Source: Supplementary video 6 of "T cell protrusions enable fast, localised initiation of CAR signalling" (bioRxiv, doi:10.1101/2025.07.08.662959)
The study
The authors film living T cells carrying a chimeric antigen receptor (CAR) against HER2 as they meet HER2-positive breast cancer cells. They follow signalling proteins on two kinds of T cell membrane, the actin-rich protrusions and the main cell body, using confocal and STED microscopy.

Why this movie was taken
It follows LAT, an adaptor protein downstream of the CAR, during the first minutes of an encounter. A Jurkat T cell expresses HER2-CAR-GFP and LAT tagged with Halo at its own gene (dye CA-JFX650). The target is an SK-BR-3 cell stained with CellMask Orange, a plasma membrane dye. Single merged panel, live confocal at 37 °C. The colour key is not given; from the staining, magenta (top) is probably the SK-BR-3 cell, and in the T cell (below) cyan is probably LAT and yellow the CAR. The printed clock (min:s) runs from 00:00 to 03:16 over 50 frames, about 4 s apart. The length of the scale bar is not stated for the movie.

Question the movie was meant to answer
Does the distribution of LAT and of the CAR in the T cell change during the encounter with the target cell, and if so when, where, and how do the two signals relate to each other?

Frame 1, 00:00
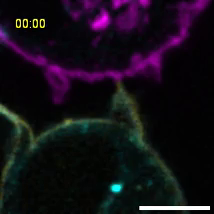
The Jurkat T cell is probing its target with a single protrusion: a tapered extension rises from the rounded cell body and its narrow tip already meets the SK-BR-3 membrane, while the rest of the T cell surface remains separated from it. Such protrusions are actin-rich in other T cell work; actin is not labelled here.

The CAR is the sensor. When it binds HER2, its cytoplasmic tyrosines are normally phosphorylated and recruit ZAP-70, which phosphorylates LAT. Phosphorylated LAT then gathers Grb2, SOS and PLCγ1, and can cluster, driving calcium and Ras signalling. The experiment asks whether CAR and LAT redistribute once HER2 is met, on the protrusion or the cell body, and which moves first.

At this point the T cell looks largely unpolarised. Taking the probable channel assignment, CAR and LAT both line the cell body and the protrusion fairly evenly; the CAR is slightly more apparent at the tip, but neither forms a strong cluster at the contact. LAT also fills a bright compartment deep in the cytoplasm, probably a Golgi-associated or recycling endosomal pool, beside a dark area that is probably the nucleus. Contact has begun before the clock starts, so its true age is unknown.

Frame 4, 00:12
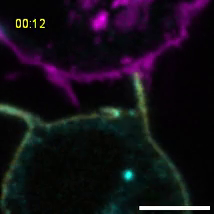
The T cell is still sampling its target and has not settled into a stable contact. Its broad, tapered protrusion loses contact with the SK-BR-3 membrane in this optical section, narrows within about 8 s, and by 00:12 is a slender finger touching a new site beside a target-cell ruffle. Such speed suggests rapid actin remodelling, though part of a ruffle sweeping through the confocal plane would look similar. The first contact therefore probably did not last, and the clock may not mark continuous CAR engagement.

CAR and LAT run together along the finger, with no distinct cluster of either at its tip. A side flap folds back onto the cell body, and both signals brighten there, LAT most at one end. Because this fold does not touch the target, stacked membrane explains it better than HER2-driven recruitment.

The internal LAT compartment shifts toward the protrusion's side of the cell. This could be early polarisation, but the cell is also moving and changing shape.

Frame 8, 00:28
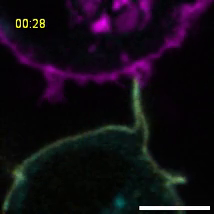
The T cell body draws back from the SK-BR-3 cell while its finger stays at the same target ruffle, so the finger is now the only near-contact. The tip sits at or just short of the target membrane, with a slight gap around 00:20, and the finger stays upright over a widened base as the body recedes. Adhesion, perhaps CAR-HER2 binding, could be holding the tip, but an actin-stiffened finger that repeatedly touches would look similar.

Elsewhere the surface keeps remodelling: the long ruffle on the far shoulder shrinks to a nub within about 16 s, and a new projection grows from the flank beside the finger. CAR and LAT both fill these target-free ruffles, and the bright fold disappears, supporting overlapping membrane rather than signalling. LAT looks slightly stronger along the finger's outer half, but neither protein forms a lasting tip cluster.

The internal LAT compartment moves away from the contact with the body, which weakens the earlier suggestion of polarisation.

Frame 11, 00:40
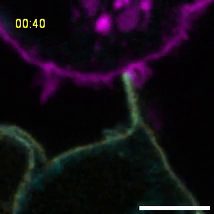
The T cell now holds its target by the finger tip alone, and its body is probably under tension from that hold. The tip closes the earlier gap and slides a short way along the SK-BR-3 membrane into the notch beside the ruffle. The cell body keeps drawing back, stretching the finger's base into a cone with a nearly straight flank. This tenting favours adhesion, possibly CAR-HER2 bonds, over a free-standing stiff finger, though the sideways slide means the bonds are not fixed to one spot.

CAR and LAT still fill the finger together. The paler tip overlaps target dye, so it is not clear evidence of recruitment.

At the far shoulder, a broad curved membrane carrying both proteins appears within about 8 s, beginning near the earlier nub. It may be a large flap of this cell or a neighbouring CAR T cell pressing in; either way, it does not touch the target. The internal LAT compartment fades from the section and cannot report polarity now.

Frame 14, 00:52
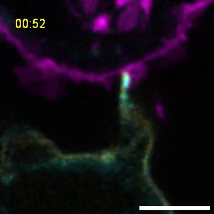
LAT is now concentrating where the finger meets the target, the first good candidate for local signalling in this encounter. The tip keeps its place beside the SK-BR-3 ruffle, and LAT brightens there at 00:48 and more strongly by 00:52, with smaller patches just behind. CAR probably rises too, as the tip is nearly white, but LAT gains more obviously and no earlier CAR cluster is resolved. CAR-driven phosphorylation and clustering of LAT at HER2 contacts would fit; LAT vesicle delivery, or a finger thickening or tilting into the section, could contribute.

Behind the tip, the straight base becomes a broad, bent neck as the front of the body sinks back and flattens. This weakens my suggestion of sustained tension, but the persistent tip still favours adhesion. A flap beside the neck folds onto the body, so the mixed bright spot there is probably stacked membrane.

The far-shoulder membrane now looks more like a lobe of this cell, as its interior appears to join the body's cytoplasm.

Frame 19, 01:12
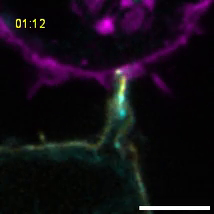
CAR and LAT are now separating along the protrusion. The LAT patch that had formed at the tip moves back toward the cell body from 00:56, becomes a distinct punctum by 01:04, and then lies in a chain of puncta down the neck. A CAR-rich segment stands out beside the target ruffle by 01:08 and strengthens by 01:12, with mixed signal between it and the LAT puncta. LAT thus brightened before CAR did, but it did not stay at the contact, which corrects the idea of a stable LAT cluster there.

Probably HER2 binding retains CAR distally while rearward actin flow or motors carry LAT clusters or vesicles inward; the movie cannot tell these apart. A second finger or fold overlapping the first could raise both signals, but would not easily sort them along its length.

The tip holds on while the bulging neck collapses into a narrower stalk. The far-shoulder lobe flattens into the body surface, which supports its belonging to this cell.

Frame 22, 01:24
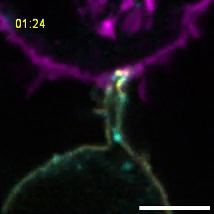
The T cell is holding CAR at the contact while LAT puncta keep travelling inward, so the separation seen earlier persists. The CAR-rich segment shortens from a streak to compact spots against the SK-BR-3 membrane, as expected if HER2 binding retains it. Meanwhile the brightest LAT punctum moves steadily from mid-neck to the neck base. A second LAT punctum moves from the base into the cytoplasm, where by 01:24 it lies clear of the surface membrane. The neck base barely shifts, so body retreat alone does not explain this. The second punctum's position favours internalised or recycling LAT vesicles over surface clusters, although rearward actin flow may have carried them at first.

LAT has not left the tip entirely: by 01:24 patches flank the CAR spots, probably through retention or fresh recruitment. Both proteins are therefore enriched at the contact, though only partly overlapping.

The neck slims into a tube whose other wall now also reaches target membrane, probably widening the contact, while the body rounds up behind it.

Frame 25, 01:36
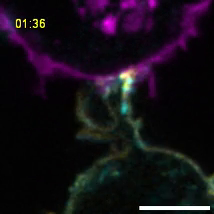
The T cell keeps CAR and LAT enriched at a contact that holds while its body swings sideways, which favours adhesion, probably through CAR-HER2 bonds. The CAR-rich spots stay against the SK-BR-3 membrane, mixed with more LAT than before. A new LAT punctum appears just behind them by 01:28, then stays nearly in place. The order seen earlier, CAR distal and LAT behind, thus recurs, but steady inward transport does not describe all LAT: this cluster may be tethered near signalling CAR or paused on actin.

The older LAT punctum reaches the neck base, stretches and fades by 01:36. It may have dispersed or left the section, so its entry into the body is not shown. The cytoplasmic punctum is also lost.

The neck's other wall opens into thin sheets and a cup facing the target, probably actin-driven spreading. Both proteins line these membranes dimly, without comparable clusters, so strong enrichment remains local to the contact and the adjoining stalk.

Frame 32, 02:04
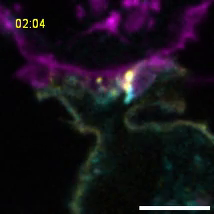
The T cell is turning its narrow foothold into a broad contact, an early synapse-like interface. Its cup-shaped sheets extend and merge into a wide, cytoplasm-filled neck, reaching the target ruffle on one side by 01:56 while new thin sheets unfold along SK-BR-3 membrane on the other. Actin-driven spreading, probably promoted by CAR signalling, would explain this.

CAR clustering spreads too: new CAR-rich spots appear beside the first contact from 01:40, and one persists as a separate punctum. At the original site, CAR and LAT overlap most around 01:44–01:52, then sort again into a compact CAR cluster at the target with LAT directly behind.

A second LAT punctum shifts away from the target until about 01:56, then gives way to a diffuse LAT patch, so the CAR-distal, LAT-behind order recurs. But the original LAT punctum ends closer to CAR as its chain shortens, arguing against obligatory inward transport. The newest sheets lack strong clusters, so membrane spreading alone does not concentrate either protein. Internal LAT remains scattered in the body, with no clear polarisation.

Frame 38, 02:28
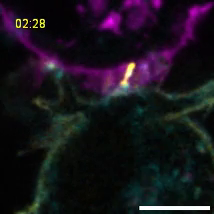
The T cell body now follows its foothold in, converting a neck-mediated contact into a broad apposition, while LAT leaves the first contact much faster than CAR. The groove beside the neck closes progressively, and by 02:28 wide cytoplasm lies directly beneath the target ruffles, while free flaps extend outward. Actin-driven spreading or contractile pulling on the anchored finger could bring the body forward.

The main CAR cluster lengthens into a continuous rod among SK-BR-3 membrane folds, probably CAR retained by HER2 along an embedded finger. LAT behind it shrinks to a diffuse cap and loses more than half its signal, while CAR there falls by about a fifth. LAT elsewhere on the surface does not fade, so bleaching is an unlikely cause. Dispersal or internalisation would fit: at T cell receptor microclusters, LAT complexes dissociate as c-Cbl arrives (PMC6336795). LAT may also have left the section with the stalk.

The second CAR punctum stretches into a thin finger by 02:12–02:16, which dims to less than half the punctum's brightness by 02:28, so not every CAR cluster is stable. A new mixed CAR–LAT spot appears at a distant membrane tether by 02:08 and persists, with LAT slightly behind CAR from 02:20. Internal LAT still shows no clear polarisation.

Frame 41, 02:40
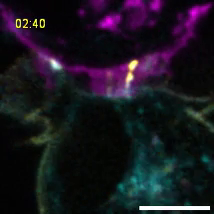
The T cell now runs two contacts in different states. At the distant tether, the mixed spot brightens steadily and roughly doubles in both proteins; by 02:40 it lies compact and elongated along the SK-BR-3 membrane, with CAR and LAT superimposed. The LAT patch behind it at 02:28 is no longer distinct, so the slight separation seen there did not last. A young signalling cluster, with LAT recruited to HER2-bound CAR, would fit, as would membrane tilting into the section.

At the older site, CAR stays distal, but its rod pinches into two beads by 02:40, probably through CAR clustering or bending of the finger out of focus. LAT there stays low relative to CAR, mostly in a paler stalk that reappears behind the beads as the T cell front flattens and draws back slightly, so the body's advance has paused here. The neighbouring finger, into which the second CAR punctum had stretched, stays faint.

The probable nucleus becomes clearly outlined just beneath the contact, while the LAT compartment brightens beside it, deep in the cell. That pool has probably re-entered the section, and it shows no polarisation toward the target.

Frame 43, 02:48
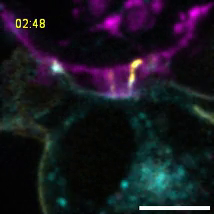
The T cell keeps both contacts, and their CAR-to-LAT balance diverges. At the older site the two CAR beads are joined again by 02:48, and the outer one lengthens into a hook along the SK-BR-3 membrane. That quick reversal makes a finger bending through the section likelier than CAR splitting into separate clusters. CAR stays distal, with mixed CAR-LAT signal confined to the finger's base. LAT around the hook falls again by nearly half while CAR hardly changes, so LAT keeps dropping out without visible transport.

The neighbouring finger now spans the gap as a continuous CAR-containing line, somewhat brighter than at 02:40 but still about half as bright as its own earlier punctum. It has probably come back into focus rather than begun to retain CAR.

The distant cluster becomes rounder and its edge more LAT-rich, while a thin stalk to the body comes into view. LAT enrichment at this contact thus lasts, and the two proteins remain mixed there.

The internal LAT pool condenses deep beside the nucleus; a few small vesicles lie nearer the contact, but no directed delivery is evident.

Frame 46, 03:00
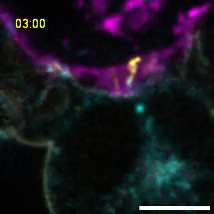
The second contact is sorting its proteins again. The compact CAR-LAT cluster at the distant tether spreads along the SK-BR-3 membrane from 02:52; its CAR dims while LAT persists in separate patches, and by 03:00 a small CAR-rich spot lies between them. HER2 probably retains CAR while LAT gathers around it, although a folded membrane turning through the section could also separate the signals.

At the older site, the CAR hook persists with mixed signal at its base, but LAT within the contact is now only about a sixth of the CAR signal. The neighbouring finger dims again, which supports focus over CAR retention.

Inside the T cell, a LAT punctum without obvious CAR brightens beneath this contact, at the end of a LAT trail from the deep pool. At T cell receptor synapses, vesicular LAT follows surface LAT and moves on microtubules (PMC5964120). Delivery would fit here too, but the punctum brightens almost in place and is not seen reaching the surface. The deep pool itself starts to approach the target side beside the nucleus, the first hint of polarisation, unless the cell is simply rolling.

On the far flank, new thin membranes rise toward the target carrying both proteins only dimly, so spreading still precedes any enrichment there.

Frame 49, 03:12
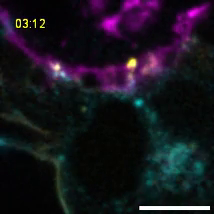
The second contact now adopts the arrangement of the first: CAR at the target, LAT behind. At the distant tether, CAR rises by about half from 03:00 while LAT hardly changes, and by 03:08–03:12 the CAR-rich signal has condensed into a bright, nearly white spot against the SK-BR-3 membrane. Some LAT remains with it, while a LAT-rich patch extends toward the T cell body. This revises my reading of LAT lying mainly around CAR. Recurrence at two sites favours real sorting, probably HER2-retained CAR with LAT less tightly held, though tilted membrane could contribute.

At the older finger, the CAR hook collapses into a compact ball above a dimmer mixed stalk, probably through clustering or the tip folding. A mixed patch beside it becomes clearer, and the far-flank membranes now meet the target, with only modest signal.

The LAT punctum steps toward the contact, back by 03:08, then forward again without reaching the surface; sustained delivery is not shown. The deep pool shifts sideways with the nucleus but also keeps edging toward the target, which the nucleus does not do. Early polarisation is therefore possible, although rotation of the whole cell would look similar.

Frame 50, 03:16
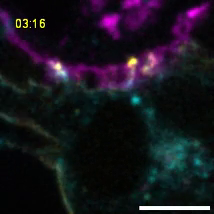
The T cell ends the movie with the same sorting at both contacts: CAR held at the SK-BR-3 membrane and LAT extending behind it toward the body. At the older finger, CAR stays a compact ball above a mixed stalk whose base is more LAT-rich. At the distant tether, the CAR-LAT spot brightens further and the LAT-rich patch persists. The mixed patch beside the older finger resolves into a curved structure with a CAR-rich lower end, probably a folded protrusion where CAR is beginning to gather, or one turning into focus.

The LAT punctum steps toward the contact again, but the T cell front beneath the finger shifts by about as much, so the gap does not close and carriage with the body explains this as well as microtubule transport. The deep pool looks looser and more granular. Since 02:48 it has moved toward the target side by about a third of the scale bar while the nucleus has not approached, yet it has also drifted sideways, away from the first finger. This could be early polarisation or a rolling cell.

Over these minutes, both proteins redistribute locally. LAT brightened first at the initial tip but largely left that contact, CAR became the persistent distal marker, and polarised LAT delivery remains unproven.

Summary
The CAR is built to bind HER2 and, through ZAP-70, to drive LAT phosphorylation and clustering; neither phosphorylation nor actin was imaged here. At 00:00 the Jurkat cell touches its target by one protrusion, with CAR and LAT fairly even along its surface. It loses that contact in this section, re-touches beside a ruffle by 00:12, and keeps a fingertip there while its body recedes. LAT more than doubles at the tip at 00:48–00:52, with a smaller CAR rise. LAT puncta then move toward the body, while a CAR-rich segment appears at the target by 01:08–01:12. The foothold holds as sheets spread (01:36–02:04); both proteins peak there near 01:52, and the body closes in by 02:28. LAT then largely leaves the first contact, while CAR persists in a rod, hook and finally ball. A second site, largely mixed from 02:08, shows similar sorting by 03:08–03:16. Probably HER2 retains CAR while LAT is held more loosely. The deep LAT pool edges toward the target after 02:48, but polarisation is not proven.

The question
Yes, partly answered. Both proteins redistribute at protrusion contacts, not across the whole surface. From near-even signal at 00:00, LAT brightens most obviously at the tip by 00:52, and CAR becomes clearly distal by 01:12. At the first contact the LAT-to-CAR signal ratio is near 1 at 01:52, about 0.5 at 02:28 and about 0.2 from 03:00, so LAT enrichment there is transient and CAR enrichment lasting. By 03:16 both sites show CAR at the target and LAT extending toward the body. In the paper's ZAP-70 movie, about nine-tenths of the CAR-bright contact is also ZAP-70-bright from 01:16, against a tenth to two-thirds for LAT here. Misregistration or tilt alone is therefore an unlikely cause of the sorting. At T cell receptor microclusters, LAT domains likewise lie beside receptor domains, but LAT follows the receptor (PMC6336795), so the LAT-first brightening here is unexpected. The order of arrival stays uncertain: contact predates the clock, the channel assignment is inferred, and only one plane was imaged. One cell, without a HER2-negative target, cannot prove that CAR signalling is the cause.

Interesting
1. The CAR-rich finger becomes embedded among SK-BR-3 membrane folds (02:28–03:16). The target may wrap the finger, enlarging the area for CAR-HER2 binding, or the finger may push in. The overlap is clear, the topology uncertain. Volumetric super-resolution or correlative electron microscopy, with target actin inhibited, would test this.

2. Neighbouring fingers keep CAR differently. A second CAR punctum (01:40–02:08) stretches into a finger at the same target membrane, which carries about half the punctum's peak CAR at 02:48 and little by 03:04, while the first finger stays bright. Lasting enrichment may need a threshold of HER2 density or adhesion. Confidence is moderate, because focus varies. Labelled HER2 and fast volume imaging, with HER2-negative targets as controls, would test it.

3. LAT puncta without obvious CAR move inward along the neck (00:56–01:24), and another lies just beneath the contact at 03:16. If the scale bar is 5 µm, which is not stated, the inward speed is about 0.1 µm/s, near the 85–95 nm/s actin flow of Jurkat cells on anti-CD3 (PMC5778112). That favours surface clusters carried by actin, which also detach from receptor microclusters under actin pull (PMC6336795), but endocytic or recycling vesicles remain possible. Inward motion is fairly secure; identity and delivery are not. Surface-selective LAT labelling, vesicle markers, and actin or microtubule inhibitors would separate these.

